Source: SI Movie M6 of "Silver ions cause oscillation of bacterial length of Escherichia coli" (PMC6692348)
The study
The authors use time-lapse microscopy to follow the shape of individual live Escherichia coli exposed to silver ions (Ag+), and compare them with untreated cells. The strain is K12 Δhns carrying a plasmid for H-NS fused to mEos3.2, but the imaging is phase contrast, with no fluorescence channel: the bacterium appears dark on a grey background. Cells were treated with 60 µM Ag+ (as AgNO3) in liquid medium, then placed on a 1% agarose pad in growth medium also containing 60 µM Ag+, at room temperature, with autofocus.

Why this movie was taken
It is one of several single-cell crops from larger Ag+-treated fields, made so that cell length could be measured over time. Single panel. Frames were acquired every 8 s in experiments of about 12 h; how many acquired frames this file keeps is not stated, and many of its frames are repeats. Acquisition pixel size 160 nm; the length of the black scale bar (top right) is not stated.

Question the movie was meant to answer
How does the length of a single bacterium behave over time in the presence of Ag+?

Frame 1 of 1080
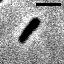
The bacterium is a single E. coli rod whose shape depends on two things: a stiff peptidoglycan wall, anchored to the outer membrane, and the turgor of a crowded cytoplasm pressing the inner membrane against it. In normal growth, MreB-guided enzymes insert new wall along the sides, so the cell lengthens at nearly constant width until FtsZ builds a septum at midcell. Growth and turgor both need an energized, ion-tight inner membrane.

From other work, Ag+ binds thiols in respiratory and other enzymes, can dissipate the proton motive force, makes membranes leaky and can condense DNA. Length therefore reports several processes: lasting elongation would mean wall synthesis continues, a plateau that it has stopped, and shortening that turgor or cytoplasmic volume has been lost.

Already exposed to Ag+, this cell still looks intact: it is a nearly straight rod, three to four times longer than wide and broader in one half, with no visible pale gap at the poles or bleb. It is dark throughout, so it is not an empty ghost, but the darkness is saturated and would hide a moderate loss of contents. A shallow indentation on one flank near midcell could be an early constriction, but it is one-sided and coarsely sampled, so division is only a guess. One frame cannot show whether the cell is growing, or even alive.

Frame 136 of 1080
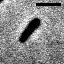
The bacterium is not elongating; if anything it is beginning to shorten. Pole-to-pole length is steady through the first half of the interval, then slips by about 1% toward its end. That is close to the scatter of single frames, about 0.8%, and shows only because many frames drift the same way. Width is steady. Net side-wall insertion is therefore too small to detect. Ag+ may have cut the energy or precursor supply for wall synthesis, but room temperature alone slows growth, and because the real time elapsed is uncertain, arrest cannot yet be told from slow growth. If the slip continues, some loss of turgor or cytoplasmic volume is probable.

The cell also stays dark, with no bleb or pale polar gap, so it has not lost its contents on a large scale. That argues against gross lysis but not against a partly depolarized or leaky membrane, since the stiff wall can hold a rod shape even when metabolism has failed.

The flank indentation seen at the start has not deepened into a constriction and is now barely distinguishable, so my tentative reading of early division is not supported.

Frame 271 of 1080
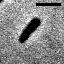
The bacterium first shortens and then lengthens well beyond where it began. By about frame 157 it is roughly 3% shorter than at the start of the movie. It then gains about 6% by about frame 245 and slips back only about 1% by the end. The scatter of single frames is under 1% and dozens of consecutive frames share each trend, so this is a real excursion in the cell's outline.

Both halves become slightly broader as the cell lengthens. Side-wall growth would add length at nearly constant width and would not be preceded by shortening. A turgor swing fits better: water leaves through an Ag+-stressed inner membrane and the elastic wall relaxes, then solutes and water return and stretch it again. In other work, removing turgor by strong osmotic shock left the wall unstretched by about 10% of its length (PMC8418109), so a partial swing would be enough. The narrower pole moves more than the broader one, so that end tipping out of the focal plane is another explanation.

The cell stays dark, with no bleb, so it has not emptied. One half remains slightly broader than the other, and no two-sided constriction appears at midcell. Division is therefore not visibly progressing.

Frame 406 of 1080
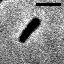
The bacterium holds its extended length for about the first half of this interval, then contracts by about 3% near frame 380 and recovers most of the loss by the end. The fall and the recovery each run through many consecutive frames. This is a second, smaller contraction and re-extension, so the earlier swing was not a single event.

Wall synthesis cannot explain a contraction, since it does not withdraw length already built. Repeated partial loss and recovery of turgor or cytoplasmic volume remains the likeliest biology, perhaps as an Ag+-damaged inner membrane leaks and its pumps restore solutes. The narrower pole again supplies most of the movement. After a strong osmotic shock in E. coli, the cytoplasm's length shrinks away from the wall mainly at the poles (PMC3325977), so the dark body may be retracting inside a less mobile wall. A tilt of that end could look the same.

The cell remains dark, without a bleb, clear polar gap or two-sided constriction, so bulk contents are retained and division is not visibly advancing. Nothing here shows whether the recovery needs metabolism.

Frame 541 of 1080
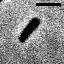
The bacterium contracts. From its extended length just after the interval opens it loses about 4% by about frame 435, partly rebounds near frame 465, then declines again to a low near frame 515. It stays short to the end, about 3 to 4% below its length at the start. The contraction is sustained, well outside the scatter of single frames.

Most of the length goes from the narrower pole, which draws in while the broader pole barely moves. Width narrows only slightly. Partial turgor loss would let the elastic peptidoglycan relax inward, without any wall being removed, and withdrawal of cytoplasm from one pole would shorten the dark body in the same place. A leaking, Ag+-damaged inner membrane could cause either, but this movie does not report membrane state, and a slight lift of that pole could also foreshorten the cell.

There is still no sustained side-wall growth. The cell remains dark, with no bleb or clear pale polar gap, so any leak has not emptied it of dense contents, and no two-sided constriction has formed.

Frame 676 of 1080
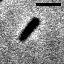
The bacterium completes another full swing: it re-extends by about 4% to a peak near frame 600, then contracts by 4 to 5% and ends about as short as it has yet been. Both phases are smooth over dozens of frames, so neither is flicker.

The recovery shows that the preceding contraction was not a one-way collapse. A wall relaxing after permanent turgor loss should stay short, whereas a cell that leaks and then regains solutes and water could shorten and lengthen repeatedly. The broader half slims by about 3% during the final contraction, so the outline loses girth as well as length, as expected if volume falls. The narrower pole withdraws about twice as far as the broader one, and its edge softens at the low point. That could mean cytoplasm drawing back from the pole, or that end tipping out of focus.

Side-wall synthesis produces no lasting elongation. The cell remains dark, without a bleb, clear polar gap or two-sided constriction, so its bulk contents are retained and division is not visibly advancing.

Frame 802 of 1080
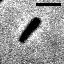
The bacterium is now lengthening. It gains 4 to 5% from pole to pole, steadily through the whole interval rather than in one step. This reverses the contraction that ended just before, and the final length is close to its earlier peaks, so it is regaining length it had already reached rather than adding clearly new length.

The broader half regains the girth it lost, while the narrower half changes little. A uniform change in where the outline is cut would move poles and flanks by similar amounts, yet length changes far more than width, so brightness alone is a poor explanation. Restored turgor stretching the elastic wall fits the joint recovery of length and girth. Side-wall synthesis could contribute to so gradual a rise, but on its own it should leave width unchanged. Only growth past the earlier maximum without a return would favour it. A cell settling flatter on the pad would also look longer.

The narrower half looks slim in the last frames, just as the surrounding background brightens, so that slimming is probably optical. The bend midway does not last, and the cell remains dark without a bleb or septum.

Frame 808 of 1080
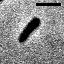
The bacterium holds the length it has just regained: pole-to-pole distance stays within the scatter of single frames. The recent lengthening has therefore not reversed at once, but this interval is only a handful of frames, too short to separate slow side-wall synthesis from a partial recovery of turgor. Either would look like a steady length here.

The cell fills out slightly as the background darkens again, so the slimness of its last frames came with a brief brightening and was probably not a change in girth. The narrower pole also changes outline from frame to frame, blunt, then knobbly, then smoothly rounded. A peptidoglycan cap is unlikely to be remodelled back and forth like that, so edge noise is more likely.

The cell stays dark, without a bleb, pale polar gap or two-sided constriction, so its envelope still retains the bulk of its dense contents despite Ag+.

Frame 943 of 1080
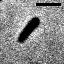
The bacterium continues to lengthen and ends at its longest so far. It gains about 2% by about frame 870, gives back about 1% near frame 895, then climbs again to end 2 to 3% above its length at the start of this interval and about 7% above its low point near frame 676. Each of these trends is shared by many frames, so the net gain is not flicker.

The end point passes the earlier peaks by only 1 to 2%. A little side-wall insertion over the whole movie could add that, but the gain is not monotonic, and both halves are slightly broader when the cell is longer. Turgor settling higher and stretching the elastic wall would change length and girth together. The cell lying flatter on the pad remains possible. Re-shortening would argue against wall synthesis as the main cause; a maintained or growing length would support it.

A notch on one flank fades, so it is not a septum. The cell remains dark without a bleb, so its envelope has not failed grossly under Ag+.

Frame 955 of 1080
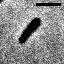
The bacterium is still holding its greatest length. Pole-to-pole distance ends within about 1% of where it began, and the small movements of either pole do not persist. The interval is only a few frames long, so it rules out an abrupt collapse of turgor or a fast burst of elongation, but not slow side-wall synthesis.

The narrower half looks slimmer and more tapered at the end than at the start. Its width changes back and forth from frame to frame, without a matching length change, which fits edge noise better than wall remodelling or swelling.

The cell remains dark from pole to pole, without a bleb or two-sided constriction. Its envelope still retains its bulk contents under Ag+, though this does not show that the inner membrane is energized or the cell alive.

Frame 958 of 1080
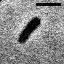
The bacterium has not visibly changed its length: pole-to-pole distance matches the previous frame within the flicker, so it still holds the length it gained earlier. Three frames are too few to show slow side-wall synthesis, but they rule out a sudden loss of turgor.

The narrower half looks fuller again, and the broader pole turns from rounded to angular, both in a single frame step and with no matching change in length. A peptidoglycan wall is very unlikely to be rebuilt that fast. An abrupt osmotic swelling could widen a cell, but it should not sharpen a pole, so a small shift in focus or tilt on the pad is more likely. This agrees with my earlier view that the tapering is not wall remodelling.

The cell remains dark throughout, without a bleb or septum, so its envelope still retains its bulk contents under Ag+.

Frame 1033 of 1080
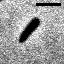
The bacterium is shortening again. Having held its greatest length at the start, it loses about 2 to 3% over this interval, early and then more slowly. The individual steps are small, but the decline is carried by many frames, so it is more than flicker.

This is the re-shortening that side-wall synthesis cannot explain, since inserted wall does not come out again on this scale without remodelling. The long climb before it was therefore probably mostly reversible. Falling turgor fits, as water follows solutes out through an Ag+-stressed inner membrane and the elastic wall relaxes; a slow change in the cell's tilt on the pad is not excluded.

In the final frame the cell also looks slimmer, especially toward the narrower pole. The surrounding background brightens at the same moment, so the outline is probably cut in by the changed contrast, and this sudden slimming should be kept apart from the slow shortening. The cell stays dark, without a bleb or two-sided constriction, so its envelope still holds its bulk contents.

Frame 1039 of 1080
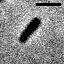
The bacterium regains girth in its broader half, so the slimming in the last frame was not the start of a collapse. The half fills out as soon as the background darkens again, while the narrower half wavers and recovers less clearly. Sustained turgor loss through an Ag+-damaged inner membrane should have left the wall relaxed and the cell thin, so a focus or contrast change is the better explanation for the slimming.

Length does not rebound with the width. Pole-to-pole distance ends level with the start of this interval or a percent or two shorter, within the scatter of single frames, and so stays below its recent maximum. The slow shortening is therefore separate from the brief slimming and has not been undone by the return of normal contrast. A partial fall in turgor remains a reasonable explanation for it. There is no net side-wall growth here.

The flank indentations shift from frame to frame, so none is a septum. The cell stays dark without a bleb, still retaining its bulk contents.

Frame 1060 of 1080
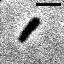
The bacterium stays at its shortened length but slims again in the last frame, repeating what it did just before frame 1039. Averaged over the interval, it is 3 to 4% shorter than at its maximum near frame 945, with no rebound and little further loss. The slow shortening has therefore persisted, as a lower turgor would allow, and there is still no net side-wall growth.

The slimming comes in a single step, on both flanks, exactly when the surrounding background brightens. Because the earlier slimming also came with brightening and then reversed, a focus or contrast change trimming the outline is again more likely than a real change in girth. Water loss through an Ag+-damaged inner membrane could also thin the cell as its elastic wall relaxes, but that should not track the background so closely. Only thinness that outlasts the brightening would point to an abrupt loss of turgor.

The cell remains dark throughout, without a bleb or a lasting two-sided constriction, so its envelope still retains its bulk contents, whether or not it is alive.

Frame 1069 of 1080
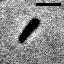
The bacterium regains its width without changing length, so its second slimming, like the first, was not a loss of turgor. It stays thin for as long as the background is bright, then fills out as the background darkens, most clearly in the broader half. That meets the test I set last time: the thinness did not outlast the brightening. A leaky, Ag+-damaged inner membrane could in principle let a cell deflate and re-inflate, but it should not do so twice in step with the background, so a focus or contrast change is the likely cause.

Pole-to-pole distance ends within a percent or two of where it began. The cell therefore remains 3 to 4% below its maximum, back near the length it had at the start of the movie, and net side-wall synthesis is still undetectable. The notches along the flank come and go, so none is a septum. The cell remains dark without a bleb, still holding its bulk contents, though this cannot show whether it is energized or alive.

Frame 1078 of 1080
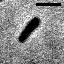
The bacterium ends close to the length it had at the start of the movie, with no collapse and no clear new growth. Pole-to-pole distance stays within the scatter of single frames through this interval, although the last frame is perhaps 2% longer than the first as the broader pole changes from blunt to domed. That pole also changed outline in the frames before, and a cap of old peptidoglycan is normally almost inert, so edge noise is likelier than new wall there. The flank notch near the broader pole is gone a few frames later, so it is not a septum.

The cell has now shortened from its maximum and stayed short, which supports my reading of slow, reversible length changes over one of sustained elongation. Repeated turgor or volume changes across an Ag+-stressed inner membrane could produce them, though changes in tilt on the pad are not excluded. The cell stays dark without a bleb, so its envelope has retained its bulk contents under Ag+, but its viability is unknown.

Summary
An E. coli rod keeps its shape because turgor presses a stiff peptidoglycan wall outward. Lasting growth requires insertion of new side wall, whereas reversible changes can come from turgor or cytoplasmic volume. Ag+ can, from other work, impair respiration and make the inner membrane leaky. This cell repeatedly shortens and lengthens. It is short near frame 157, long near 245, short near 380, long near 410, short near 435 to 515, long near 600 and short near 676. It then climbs to its maximum near frame 945 and shortens again by 3 to 4%. The larger swings are 4 to 7%, against a single-frame scatter of about 0.8%, and girth rises and falls slightly with length. The end is within about 1% of the start. Slimmings near frames 1033 and 1060 follow brief background brightening and are probably optical. The cell never visibly bleeds, empties or divides, though saturated darkness would hide a moderate loss of contents. Its viability is unknown, and repeated frames prevent conversion to hours.

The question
In the presence of Ag+ this bacterium's length fluctuates irregularly around a nearly constant value instead of increasing steadily. If the file keeps the acquisition sampling, the cell is about 4.6 µm long and its larger swings are about 0.2 to 0.3 µm. That is one to two sampled points, but each trend is shared by dozens of frames. Three other single-cell movies of the study, which show the same brightening frames and so probably come from the same experiment, also fluctuate, by about 9 to 14%, but not in step with this cell. Shared focus drift is therefore a poor explanation. A rod in Movie M14, presumably an untreated control, instead lengthens smoothly by more than a quarter. This supports a link to Ag+ without proving it, and an individual cell's tilt is not excluded.

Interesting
1. The cell regains length after each contraction (frames 157 to 245, 515 to 600, 676 to 945). Leakage followed by restored turgor could do this. Elsewhere, removing turgor by osmotic shock changed wall length by about 10% (PMC8418109), so swings of 4 to 7% are plausible. Confidence is high that the outline changes, moderate to low for turgor. Test with an outer-membrane label, a membrane-potential dye and z-stacks, with and without Ag+.

2. The narrower pole supplies most of the length change in the larger swings up to frame 676. Cytoplasm may withdraw from that pole, as in plasmolysis, where it retracts mostly at the poles (PMC3325977). Confidence is moderate for the asymmetry and low for the cause, since that pole could tip out of focus. Test with separate cytoplasmic and outer-membrane labels.

3. Neither net growth nor division appears, although the cell stays dark. Wall synthesis may be stalled without lysis. Darkness is a weak test of membrane integrity: after osmotic bursting stress, some E. coli lost GFP yet stayed phase dark (PMC3869158). Confidence is high for the absence of net growth and low for the cause. Test with fluorescent D-amino acids, a dye-exclusion assay and regrowth after Ag+ removal, beside untreated cells.

